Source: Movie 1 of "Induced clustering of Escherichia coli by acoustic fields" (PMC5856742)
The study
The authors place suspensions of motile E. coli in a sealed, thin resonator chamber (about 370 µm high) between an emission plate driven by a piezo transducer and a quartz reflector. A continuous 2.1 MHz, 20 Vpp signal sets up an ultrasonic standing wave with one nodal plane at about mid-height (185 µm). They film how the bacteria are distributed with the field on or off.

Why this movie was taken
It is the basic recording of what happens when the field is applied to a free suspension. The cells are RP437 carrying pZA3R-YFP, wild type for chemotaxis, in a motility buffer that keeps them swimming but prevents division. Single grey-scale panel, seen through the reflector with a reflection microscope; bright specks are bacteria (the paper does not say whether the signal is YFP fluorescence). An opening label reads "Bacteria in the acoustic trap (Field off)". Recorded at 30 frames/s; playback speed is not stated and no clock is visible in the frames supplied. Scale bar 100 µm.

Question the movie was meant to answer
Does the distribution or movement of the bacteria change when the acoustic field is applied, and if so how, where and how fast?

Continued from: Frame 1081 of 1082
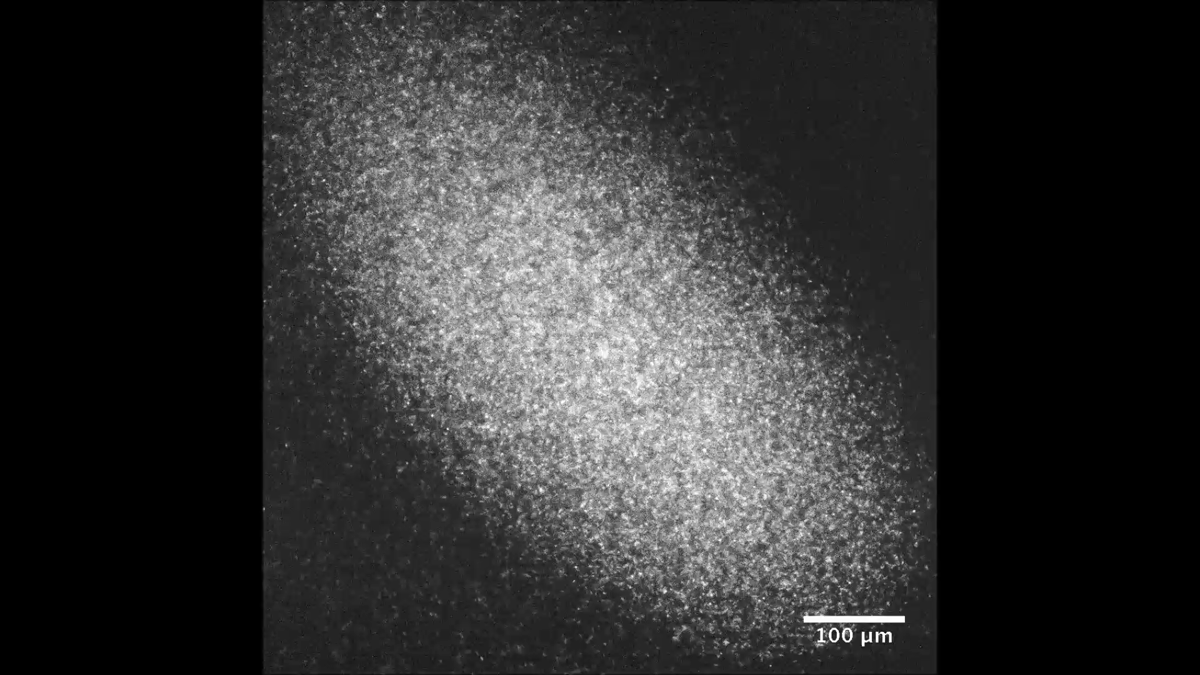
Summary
Motile *E. coli* spread themselves by flagellar run-and-tumble swimming, while sound both pushes on cells and sets the fluid moving. Times assume real-time playback, which the field-off swimming speed (about 15 µm/s) supports. With the field off (until about 3.7 s), cells swam independently and lay dispersed. At switch-on they swept outward together at about 100 µm/s, and more became sharp, probably by moving toward the nodal plane. By 9 s two counter-turning streams had formed, with a band between them as its flanks emptied. By 13.6 s this was an elongated cloud, blunt at one end. Until about 21 s its outline was mostly steady, while rim cells streamed toward the trailing end and the interior drifted slowly back. Around 22–24 s the stream sped up, the blunt end retreated, and a front of new cells arrived at about 200 µm/s and merged. By 31–36 s the trap had absorbed many of them into a larger, still loose cloud. Division was blocked, so the local rise came from cells moving in.

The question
Distribution: answered clearly for this one recording. Cells are even with the field off (frame 1) and not yet gathered at 139, form a band by 274, and occupy a cloud with cleared flanks by 409–544. Gathering takes roughly 5–10 s, and the trap refills after the influx (814–1081).

Movement: it changes at once. Independent swimming gives way within a few frames to shared flow several times faster than swimming, which settles into two loops around the cloud. Closed loops mean radiation force alone cannot explain the motion; acoustic streaming is the likely carrier. What concentrates the cells is not separated: lateral radiation force, or axial holding at the node while converging fluid escapes vertically. Inside the crowd, cells still spread at about 17 µm/s per axis, consistent with continued swimming. Depth focusing is inferred from sharpness. Release is not shown: the label disappears, but circulation and cloud persist, so the sound was probably still on.

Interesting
First, the crowd stays broad and internally mobile. Swimming may balance the trap: in an acoustic trap for artificial swimmers, weak confinement gives a broad, Boltzmann-like distribution, and strong confinement piles swimmers at the rim, pointing outward (PMC4792924). In another movie of this study, the circulation stops within about half a second of switch-off, and cells at the margin then move outward as the cloud disperses over many seconds, so trapped cells remain motile. Confidence that thrust sets the width is moderate, because streaming also stirs the crowd. Compare paralysed (*motA*) and smooth-swimming (*cheY*) mutants at the same voltage, tracking sparsely labelled cells.

Second, the cloud widens from about 220 µm across at frame 544 to about 290 µm at 1081, as the influx is taken up. Independent swimmers in a fixed trap should keep the same relative profile whatever their number, so this could mean crowding or cell–cell interactions. Confidence is low: flow and supply changed too, and the focus changed near the end. Measure normalised density profiles at several cell concentrations and constant voltage.

Third, the flow is both supplier and disturber: it surged just before the front arrived, and kept cells streaming along one flank afterward. Collective transport by flow is highly likely; what made it surge (streaming, heating or a leak) is unknown. Add small tracer beads, which follow flow with little radiation force, and film with sound on and off, at several depths.

